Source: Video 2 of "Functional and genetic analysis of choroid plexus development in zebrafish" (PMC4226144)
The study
The authors made an enhancer trap zebrafish line, Et(cp:EGFP)sj2, to follow the choroid plexus in living larvae, test its barrier properties, and screen for mutants.

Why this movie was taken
It is the wild-type reference for time-lapse films of mutants. One live larva, treated with PTU to prevent pigment, is filmed in dorsal view of the head by confocal microscopy, 20× objective. Green is EGFP, the line's reporter for epithelial cells of the diencephalic (third ventricle) and myelencephalic (fourth ventricle) choroid plexus. Single panel; each frame combines a z-stack. Images every 30 min: from 54 h post-fertilization for 48 h if Movie 2, or from about 30 h for 65 h if Movie 1. No clock, labels or scale bar are visible in the frames provided.

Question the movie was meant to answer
How do the position, arrangement and brightness of the GFP-labelled cells behave over time in a wild-type larva?

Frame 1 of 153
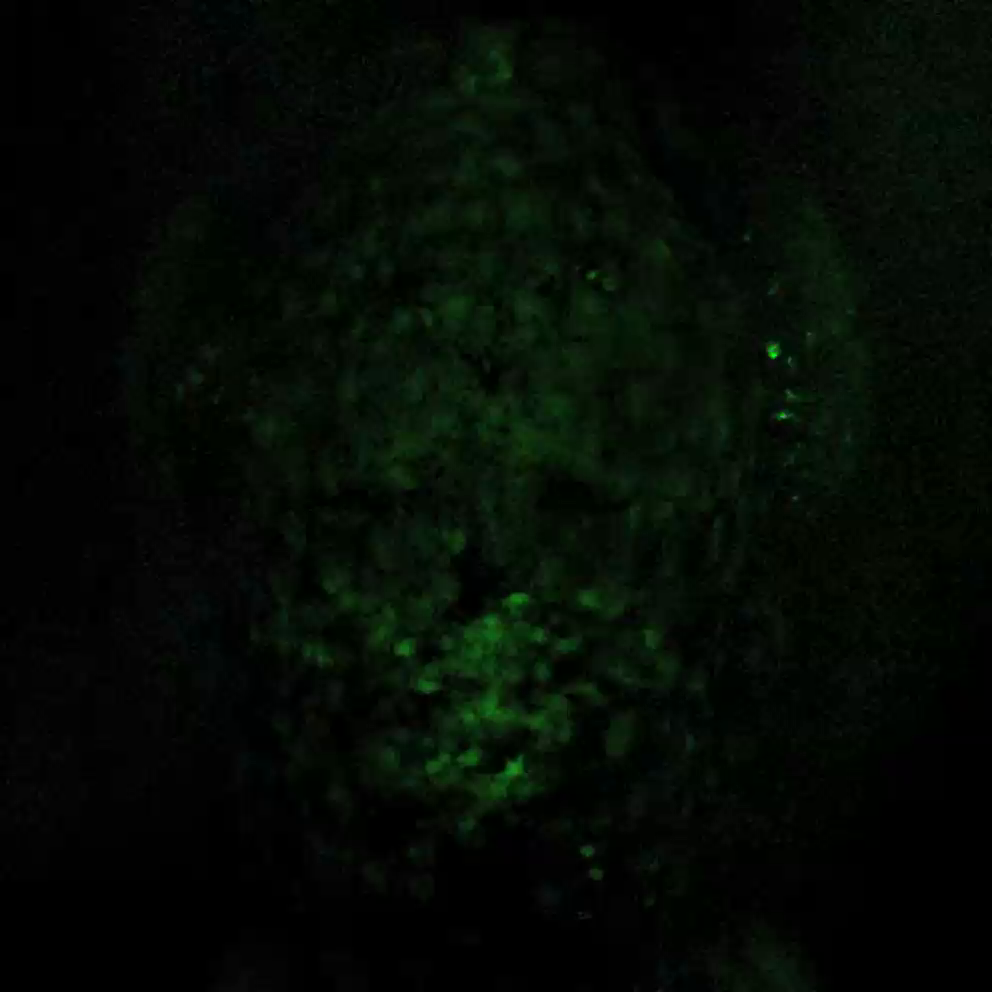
The choroid plexus is a sheet of specialised ependymal epithelium, sealed by tight junctions and served by nearby vessels, that secretes cerebrospinal fluid and controls what passes from blood into the ventricles. Zebrafish have a diencephalic plexus over the third ventricle and a myelencephalic plexus in the thin roof of the fourth ventricle, over the hindbrain. In this line an enhancer near the insertion drives EGFP in the plexus epithelium, so brightness reports enhancer activity plus accumulated stable EGFP, while position shows where those cells lie. In another zebrafish line, labelled roof cells first lie scattered and then coalesce at the dorsal midline [PMC2528000]; this wild-type film can show whether, and how, they do so here.

At the start the hindbrain plexus is not yet compact. Weakly and unevenly labelled cells form a loose, ragged field along the hindbrain midline, with separate brighter cells to either side and dark gaps between, which suggests a roof epithelium still being specified or assembled. Some scattered cells may instead be skin or other cell types expressing the reporter. A faint labelled cluster already sits at the front midline, where the diencephalic plexus and the pineal organ lie close together; it could belong to either. The bright specks at one eye are probably reflective iridophores, which PTU does not remove, rather than plexus cells.

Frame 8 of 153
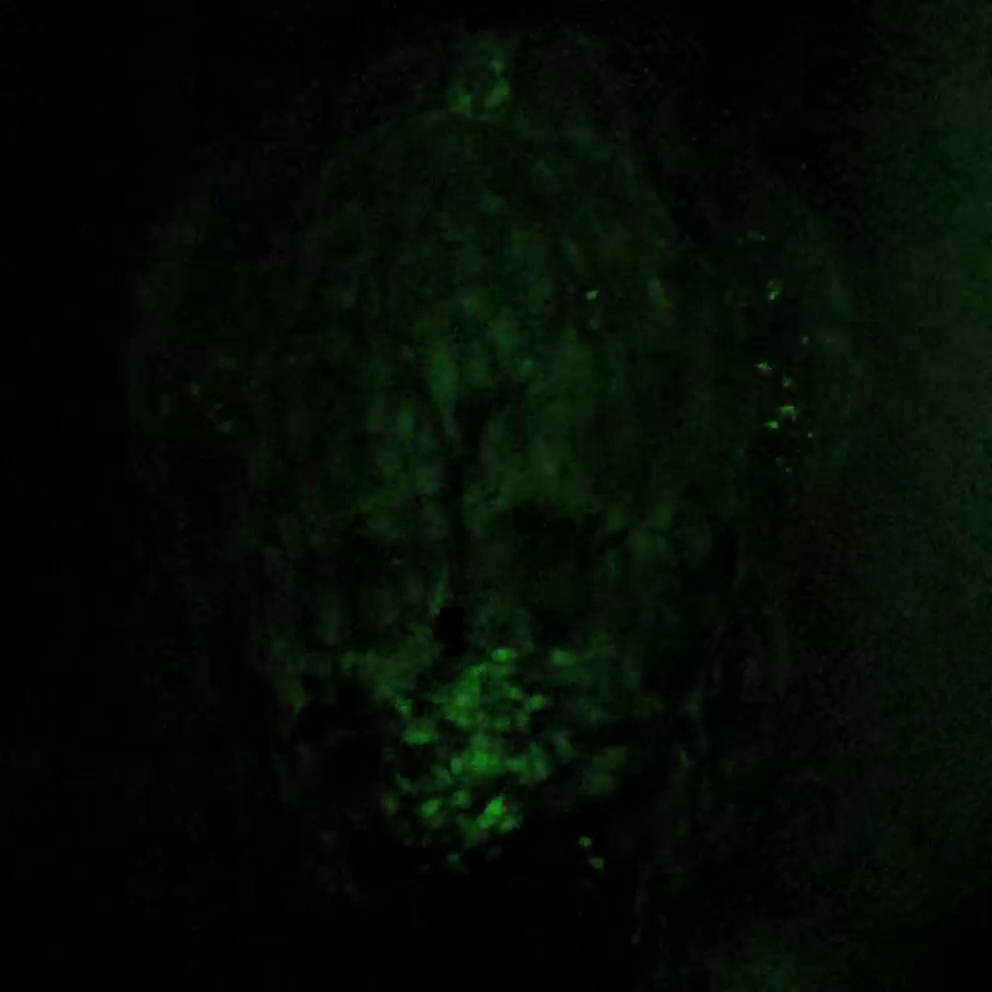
The hindbrain plexus primordium is still loose and has converged only slightly. Recognisable cells, such as the bright one at its front edge, the bright one near its rear and their flanking neighbours, keep the same order, but the spacing between them shrinks a little along and across the midline. This fits a roof epithelium whose cells rearrange slowly while staying linked, though a small tilt of the head could also shorten these distances.

The larger shift, toward the tail, is probably not migration. The dark midline gap just ahead of the plexus moves back with it, so the brain is carrying these cells, probably as the head grows and straightens or the larva settles. Two labelled cells behind the plexus barely move, so they probably lie in another layer, perhaps skin.

The faint mosaic over the head fades while the midbrain midline emerges, suggesting skin leaving the imaged depth; the loss of dim lateral cells therefore cannot all be read as convergence.

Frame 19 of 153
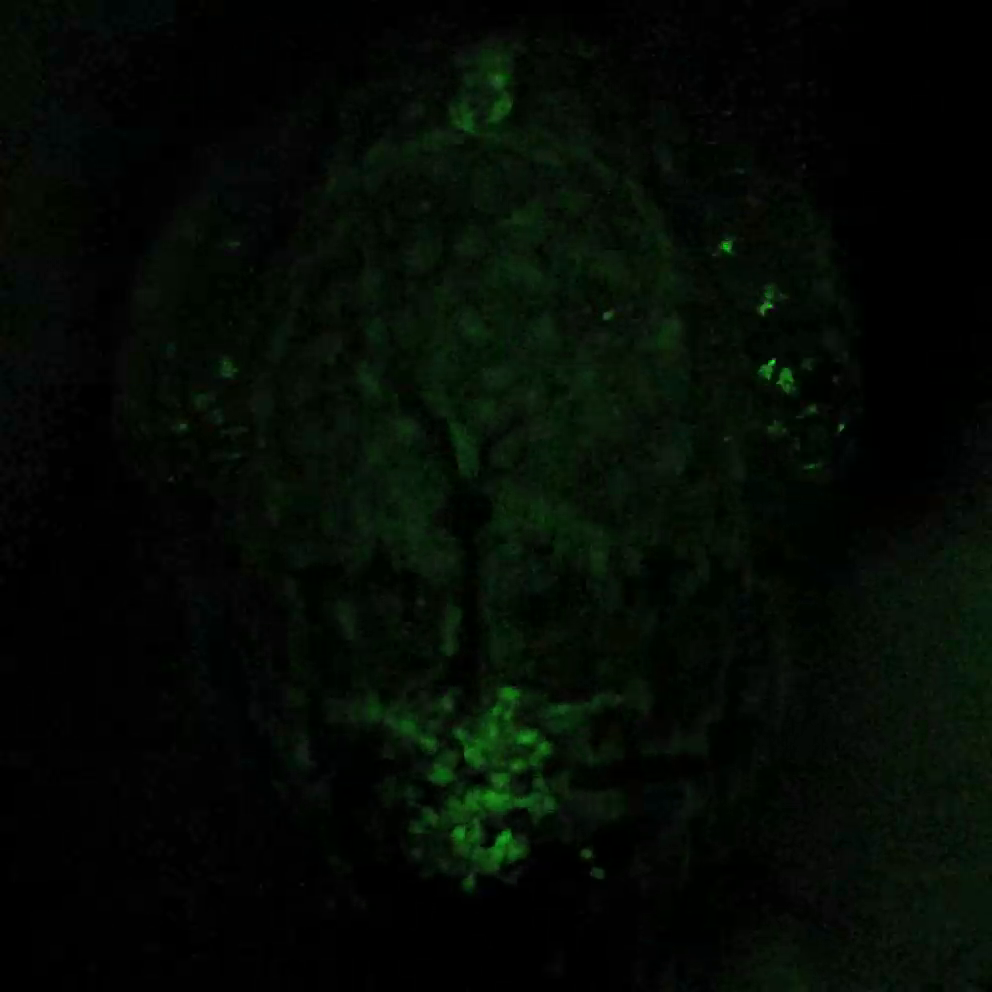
The hindbrain plexus is becoming more compact by drawing neighbouring epithelial cells closer together, with no obvious influx of new ones. Its flanking cells now lie nearer the midline, and the bright pair near its rear has come together around a small dark gap; the field shrinks by roughly a tenth both along and across the midline, while the eyes keep their spacing. The order of recognisable cells holds, so they probably rearrange while keeping their junctions, although tilt or a stretching roof could contribute. Dim lateral strands still reach outward at the front, so convergence is incomplete.

Most of the tailward shift is again carriage by the brain: the forked midbrain midline moves back with the plexus, and both slow late in the interval. In the hindbrain plexus EGFP stands out only slightly more, and closer packing could explain that without stronger enhancer activity.

The front midline cluster brightens more clearly. It shows labelled cells to either side of a dark centre, with a dimmer patch ahead of them. The paired cells probably belong to the pineal organ, since in another larva of this line a ring of labelled cells stands here from about 30 h; the patch ahead is the better candidate for diencephalic plexus. More eye specks suit maturing iridophores.

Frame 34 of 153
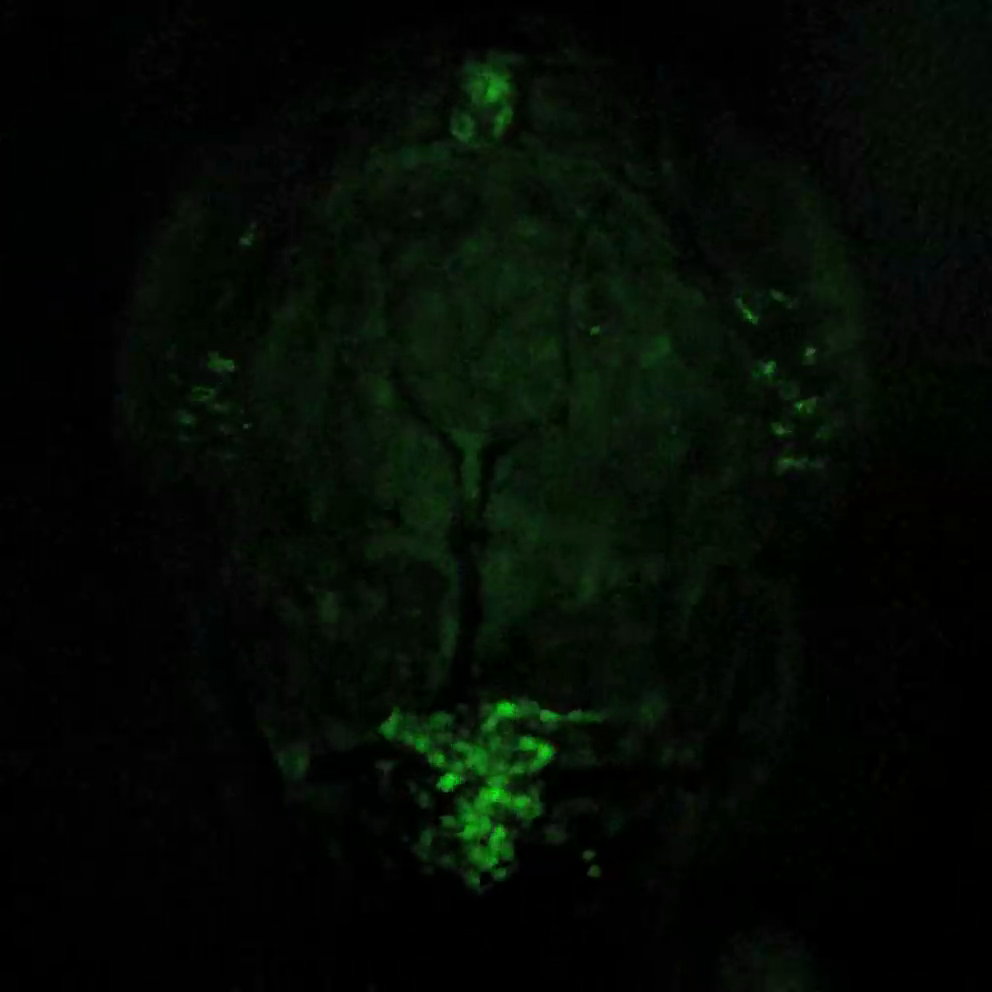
The hindbrain plexus is now drawing inward within a nearly stationary head, so the gathering can be separated from carriage by the brain. The midbrain fork and the two cells behind the plexus scarcely move, yet the dim strands reaching out from the front edge shorten into brighter arms, and the rear field narrows as the dark gap between its bright pair closes. The result is a broad front tapering to a narrow tail. This gradual change fits linked epithelial cells converging unevenly, probably by junctional rearrangement or by shrinking their surfaces; individual cell exchanges cannot be resolved.

EGFP now rises clearly in both labelled regions: the brightest cells of the hindbrain plexus gain about 40%, while the midbrain background gains only about 14% and the two cells behind do not brighten. Closer packing alone is therefore a weaker explanation: enhancer activity has probably increased, or stable EGFP has accumulated. In the front cluster the forward patch overtakes the paired cells behind it and becomes the brightest part. That rise, shared with the hindbrain plexus, strengthens its candidacy as diencephalic plexus, with the dimmer cells behind probably pineal.

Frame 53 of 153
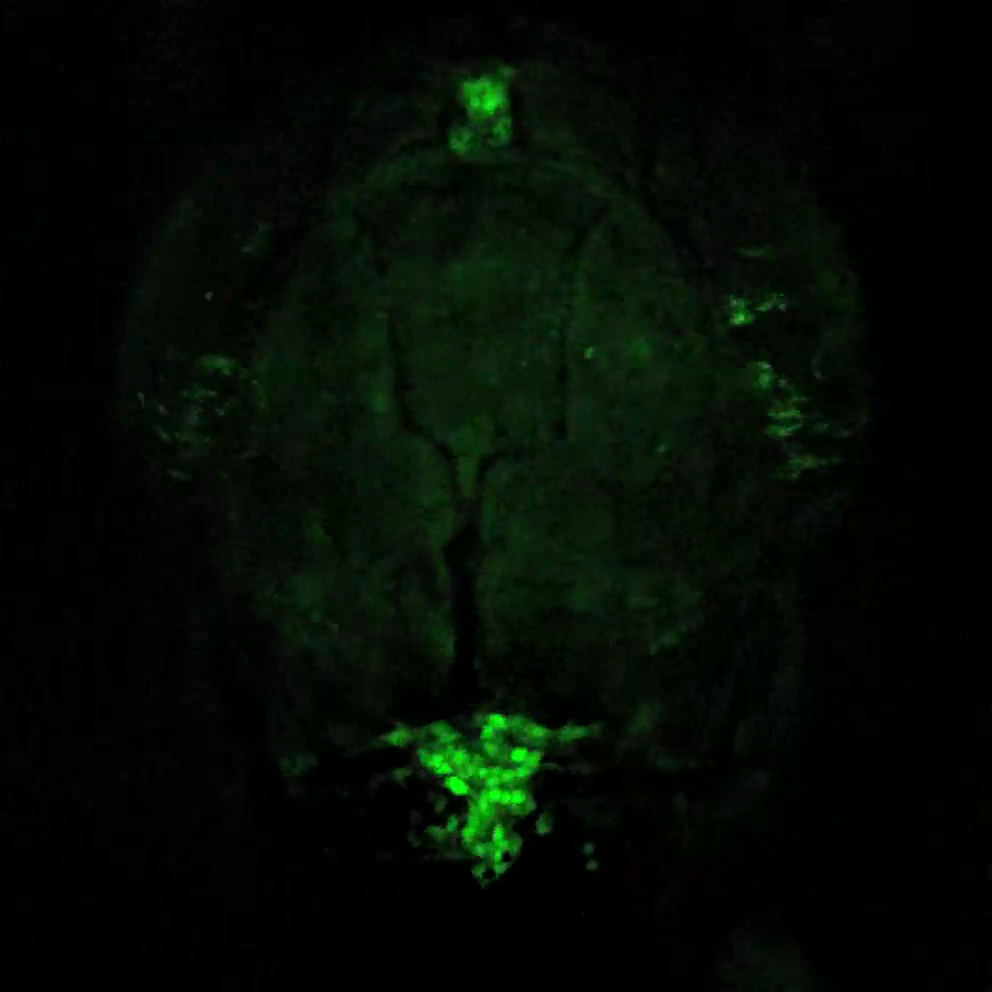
The hindbrain plexus keeps condensing, and its epithelium now looks more like a packed sheet. Bright, rounded cell-sized units crowd the midline, while the front-left shoulder draws in and leaves a thin arm, so slender arms now reach out on both sides. A few dim cells remain separate beside the narrowing rear, suggesting they lag behind or are less tightly linked. Brain, front cluster and front edge of the plexus drift slightly tailward together, but the rear tip hardly moves, so the plexus shortens by roughly a tenth. A rear attachment or slight head tilt could explain this.

EGFP rises gradually but unequally: the left-flank cell brightens early, other cells later. The brightest plexus cells gain about half, the midbrain background only about a seventh, and the two cells behind the plexus hardly change, which argues against a general signal gain and favours cell-by-cell reporter accumulation, perhaps as differentiation proceeds. Small dark holes at the rear tip may be unlabelled cells or gaps.

The front cluster brightens at least as much. Its forward cells draw together into a compact core, while the pair behind, probably pineal, stays dimmer.

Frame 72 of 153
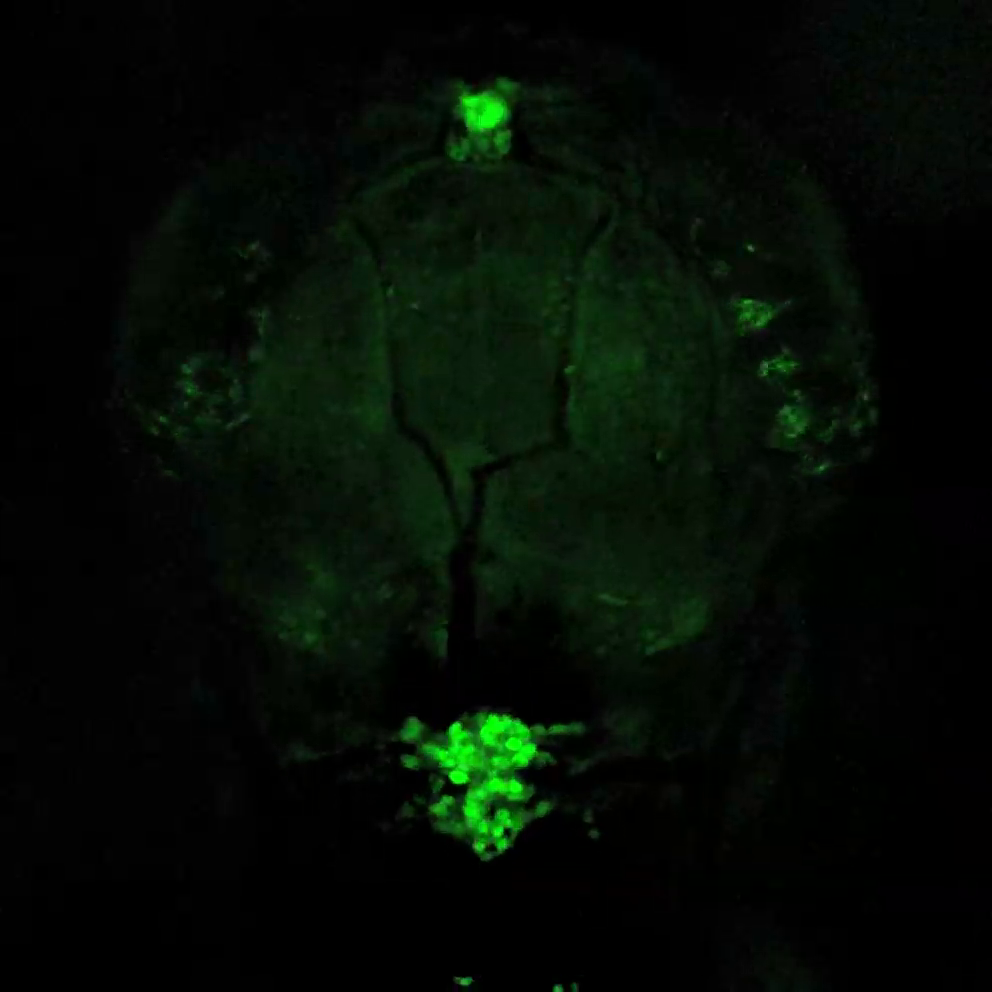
The front of the hindbrain plexus is rounding up from a broad wedge into a dense, domed cluster of plump epithelial cells. Its side arms shorten, the left one to a small rounded knob, while the bright left-flank cell and the bright cell on the opposite side keep their places. This suggests further gradual packing of linked cells rather than mass migration. A few dim cells still lag beside the narrower rear portion. Just ahead of the plexus, faint tissue signal gives way to a dark space on both sides of the midline, probably ventricular fluid or a new depth of view, and faint labelled patches emerge to either side, perhaps in the cerebellum.

The rear tip has moved forward, but so have the two cells behind it, which until now had stayed put. New labelled spots of unknown identity also enter from behind by the end, while the front cluster shifts slightly tailward. Head straightening or tilt probably explains much of this shortening along the midline, by roughly a seventh with no change in width, so active contraction is unproven.

EGFP rises further in the plexus. In the front cluster, the compact forward core brightens strongly while the cells behind stay dimmer, which fits diencephalic plexus in front of pineal cells.

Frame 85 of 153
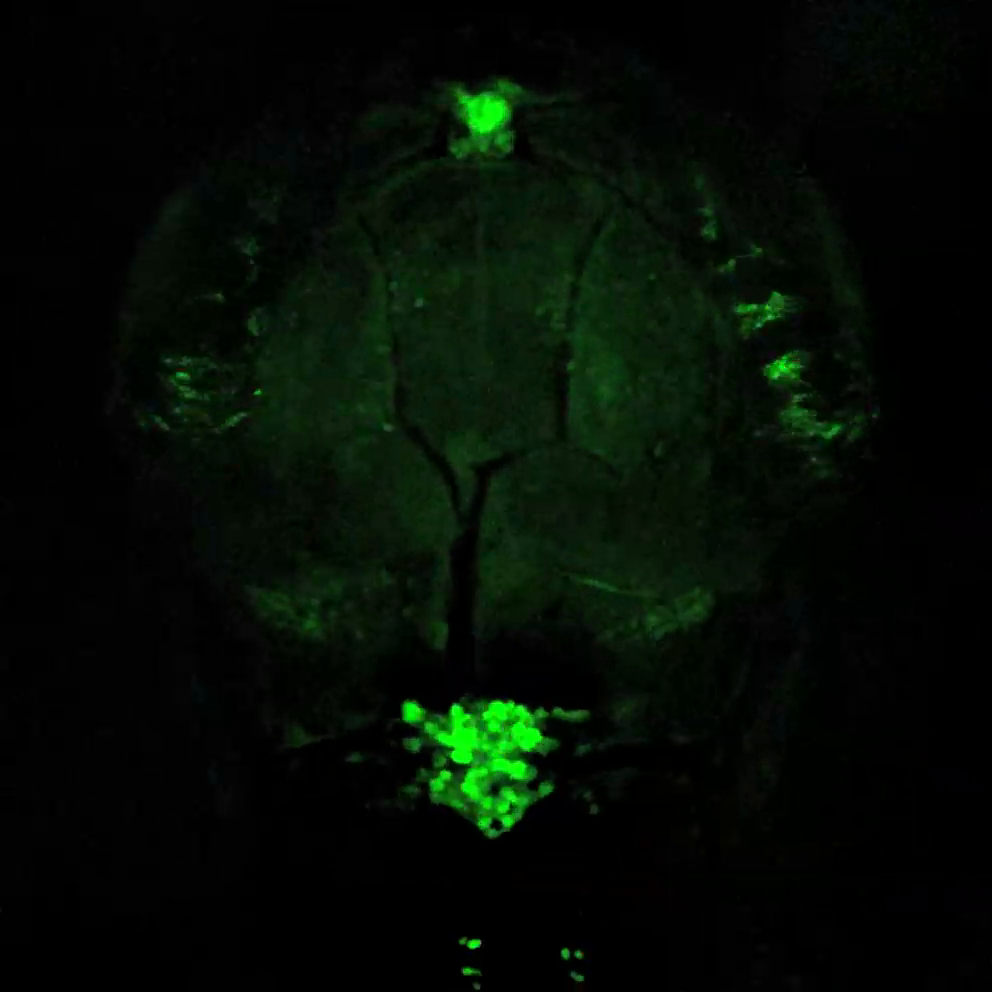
The hindbrain plexus has moved from drawing cells inward to a phase dominated by filling in and brightening. Its width barely changes, with the left knob and the right arm still about as far out as before. Within the domed front, more cells reach high EGFP and the dim gaps between bright units close. The left knob also brightens, so cells at the edge are probably catching up in reporter accumulation, although near-saturation now hides differences among the brightest. The small dark hole ringed by cells at the rear tip persists.

Forward displacement increases toward the tail: least at the midbrain fork, about twice as much at the plexus, most in the spots behind it. This gradient favours straightening or tilting of the head as the cause of the slight shortening, rather than plexus contraction. Those spots now form two small groups beside the midline, possibly neurons or sensory cells.

In the front cluster, the bright core holds its place and grows slightly, with faint labelled extensions to either side, while the cells behind stay dimmer.

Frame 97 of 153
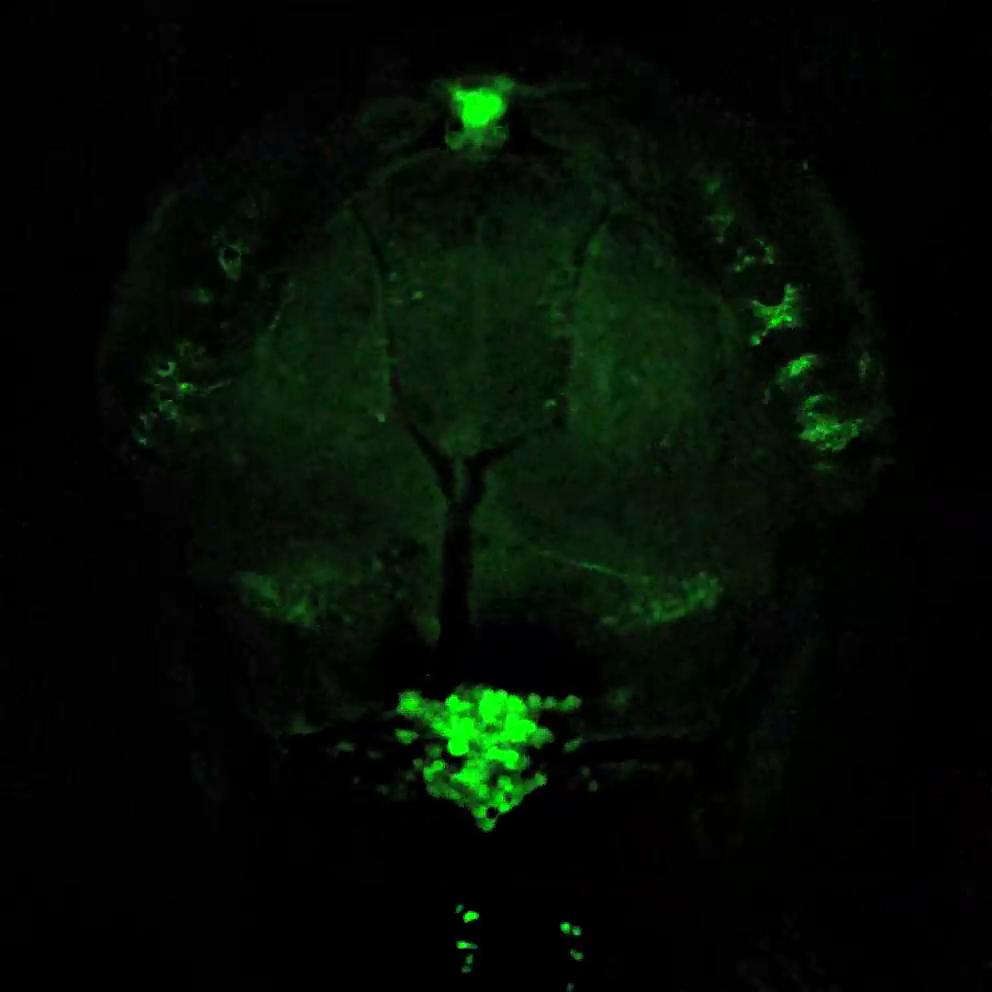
The hindbrain plexus is consolidating its sides rather than converging further. Its width barely changes, but the dim gap between the left knob and the main cluster fills with labelled cells. The right arm, previously a thin streak, becomes a brighter row of rounded units. These arms therefore look like chains of epithelial cells switching on or accumulating EGFP late, perhaps as they differentiate or round up, not simply processes being withdrawn. A few dim cells still lie apart at the flanks, and the dark hole at the rear tip persists.

The plexus no longer shortens: its front edge moves forward slightly more than its rear tip. The paired spots behind advance much further, so straightening of the trunk or tilt remains the likelier cause of their approach. The eyes sit slightly farther apart, probably through head growth, yet the plexus does not widen, suggesting it holds together as a linked sheet.

In the front cluster the bright core enlarges and fills in, while the cells behind remain dim, so the two-group pattern holds.

